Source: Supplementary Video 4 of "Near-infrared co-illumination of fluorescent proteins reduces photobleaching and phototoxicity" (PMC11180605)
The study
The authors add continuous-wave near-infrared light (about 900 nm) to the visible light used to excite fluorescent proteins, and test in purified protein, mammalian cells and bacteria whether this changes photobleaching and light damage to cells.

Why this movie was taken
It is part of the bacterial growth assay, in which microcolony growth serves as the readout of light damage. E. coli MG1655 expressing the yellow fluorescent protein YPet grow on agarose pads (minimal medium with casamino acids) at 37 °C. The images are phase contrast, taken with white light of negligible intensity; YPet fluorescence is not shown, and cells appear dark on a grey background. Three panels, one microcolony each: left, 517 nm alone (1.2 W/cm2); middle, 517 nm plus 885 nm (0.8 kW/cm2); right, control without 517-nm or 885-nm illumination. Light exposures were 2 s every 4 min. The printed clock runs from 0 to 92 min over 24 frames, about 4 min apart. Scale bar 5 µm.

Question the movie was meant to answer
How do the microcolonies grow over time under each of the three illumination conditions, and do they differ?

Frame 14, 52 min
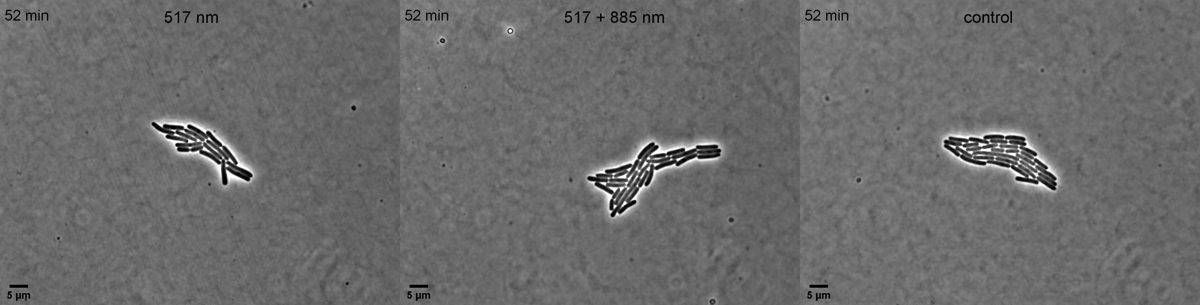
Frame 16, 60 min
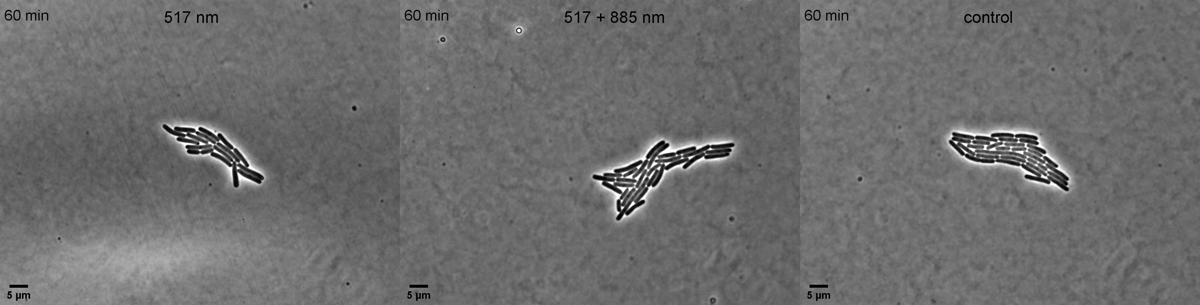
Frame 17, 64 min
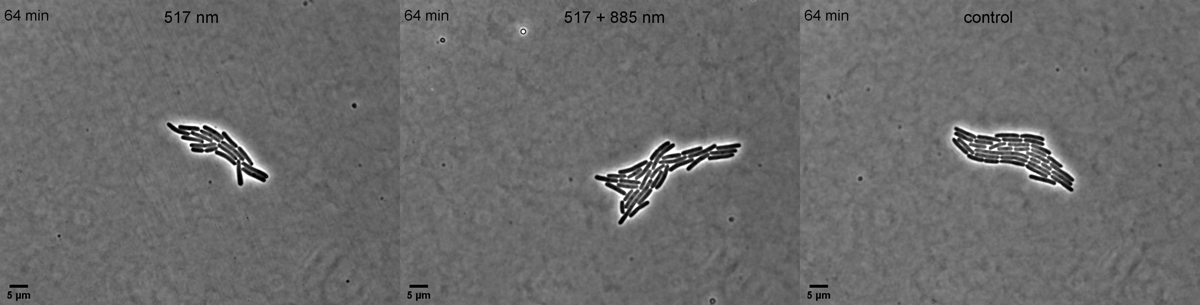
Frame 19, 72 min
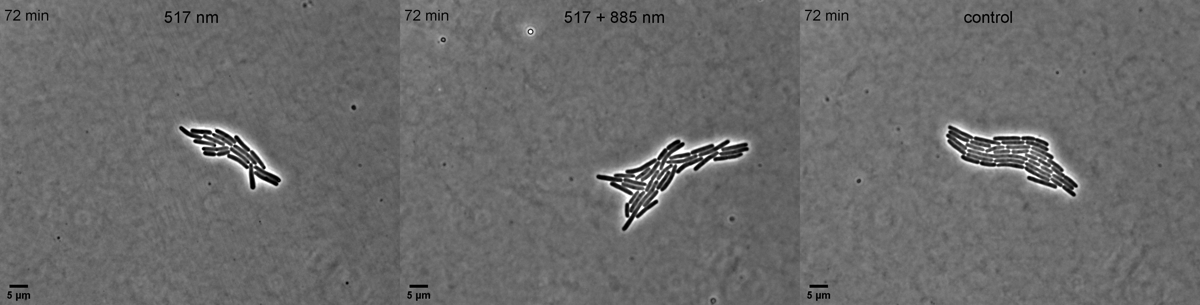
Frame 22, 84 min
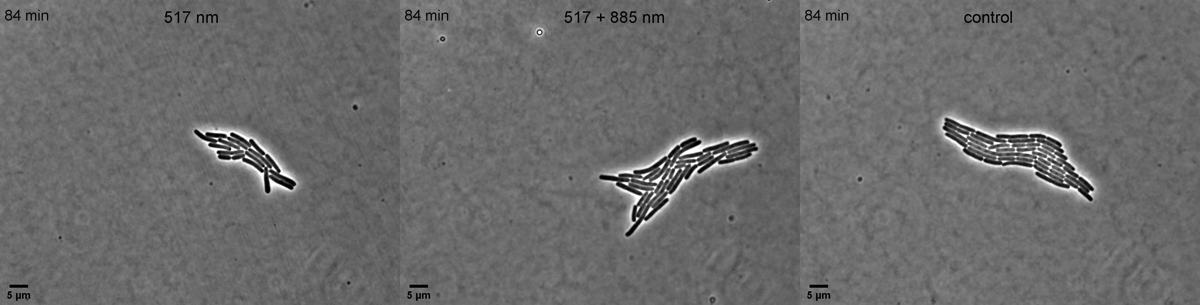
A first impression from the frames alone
Late slowing coincides with the colony drifting away from its starting place; some cells may be leaving the 885-nm protected zone. Frames: this colony grew like the control until about 72 min, then gained about 22% in area against about 30% by 92 min. Over the movie its middle moved across roughly a third of the panel width, and at the end it lies farther from the panel centre than at the start. Knowledge: intense near-infrared illumination is often confined to a spot, while visible light can cover a wider field. Inference: if the 885-nm profile is fixed and narrower than the 517-nm profile, drift and spreading would expose outer cells to 517 nm with less 885 nm. The slowing would then reflect geometry and not a limit of photoprotection. Residual damage accumulating everywhere, or ordinary colony variation, would look similar in total area.

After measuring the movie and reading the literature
Drifting light-protected bacterial colony slows slightly late
One bacterial colony shielded by infrared light grew about 15% more slowly in its last 20 minutes, after its slide had drifted about 39 µm, but the movie cannot show whether drift out of the shielding light caused this: the far arm still grew faster than the rest, although it lost more of its own earlier speed.

What cannot be tested comes first. Whether this colony drifted out of the protecting 885-nm light needs an intensity map, or growth and bleaching against field position in all 14 colonies. Neither is available here, so the cause stays open.

What is seen is one colony. Measured as filled outline, it doubled at 1.02 per hour until 72 min and at 0.86 afterwards, gaining 22% while the one control gained 30%. Four thresholds agree. The effect is small, about 4% of final area, and the control's own rate wanders between 0.97 and 1.12. The paper's mean of 14 dual-lit colonies follows the control to 88 min and lies below only at the last point, so I claim nothing beyond this colony.

The drift is real and passive. A free particle moved by nearly the same vector as the colony, while camera-fixed marks stayed put. The displacement is about 39 µm. Because the light comes through the objective, the cells moved relative to the beams (inference). The 517-only colony drifted too.

Growth by position gives a mixed answer. In the last 20 min the far arm grew at 0.88-1.09 doublings per hour and the base at 0.76-0.83; the arm was faster in all 6 usable variants of the measurement. An arm that had lost protection strongly would lag, and it does not. But the arm lost more of its own earlier speed than the base in 5 of 6 variants, by a margin close to the error of a hand-drawn boundary. Optical flow put the lowest rates at the right-hand end, though equally before 72 min, and it failed calibration. The largest drift step, at 44-48 min, brought no clear change in growth.

Fluorescence favours unequal light. Supplementary Fig. 13a shows this same colony with a visibly dimmer arm at 92 min and a slightly dimmer tip at 44 min. Less 885 nm, weaker 517 nm farther out, less glare from neighbours or lineage differences could each do this. I could judge it only by eye.

My reading: mild colony-wide slowing from residual damage or chance, about 60%; a contribution from beam geometry about 30%; measurement artefact about 10%. Residual damage has precedent: protection fails at 10-s exposures in the source paper, and yeast slow with cumulative light dose. The authors state that both beams cover the same field, without showing a map. The observation is confirmed; its explanation is not settled.

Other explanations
1) Drift into a lower 885:517 dose ratio (about 30% as a contributor). For: drift is real and uncorrected; in Supplementary Fig. 13a this same colony (1 of 1 dual colonies shown) has a dimmer right arm at 92 min and a slightly dimmer tip at 44 min; bright and dim cells lie at similar x near the junction, which suggests past dose or lineage more than shading alone; the 517-only colony looks even up to x about 305; the arm's fall in rate is larger than the base's in 5 of 6 variants. Against: the arm is still not slower than the base; boundary error is roughly 0.1/h (my estimate), close to the difference; the authors state that 885 nm covers the same field as the visible light. Arm dimness was judged by eye; 517-nm fall-off farther out, less glare from neighbours, or lineage differences would look similar, and display saturation at 0 min hides any starting difference.
2) Segmentation or packing artefact (about 10%). Against: four thresholds agree. For: gaps and narrow arms alter filled area, two variants broke the base fill.
3) Focus or tilt change with drift: not separately measured; frames look in focus.

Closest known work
Nearest: PMC11180605 (opened; the source): same colony, whole-colony protection, its failure at 10-s exposures, and deliberately confined NIR spots (45 and 80 µm) on another microscope, outside which cells are unprotected. Left as new: only the measured passive drift, the small late slowing of this one colony, and the arm/base comparison; no established mechanism.
PMC7718758 (opened in passages): yeast growth falls with cumulative light dose, with a no-effect threshold; same logic as residual damage, but another organism, no NIR and no spatial gradient.
PMC12672575 (abstract opening only): co-irradiation against bleaching of switchable proteins. PMC6426843 (abstract opening only): artefacts of uneven excitation in DNA-PAINT.

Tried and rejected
Raw thresholded dark area: threshold dependent. Dense optical flow: about 0 in the arrested 517 colony, but it underestimated known growth (0.69-0.77 against 0.86-1.03/h); it put the lowest rate in the right-hand fifth, 0.47 at 72-92 min, which is against my arm/base result, but also 0.49 at 52-72 min, so it shows no late change there; not trusted. A first heavier version returned no output. Automatic single-cell segmentation merged cells. Pixel measurement of Supplementary Fig. 13a was impossible because no figure files are in the sandbox.

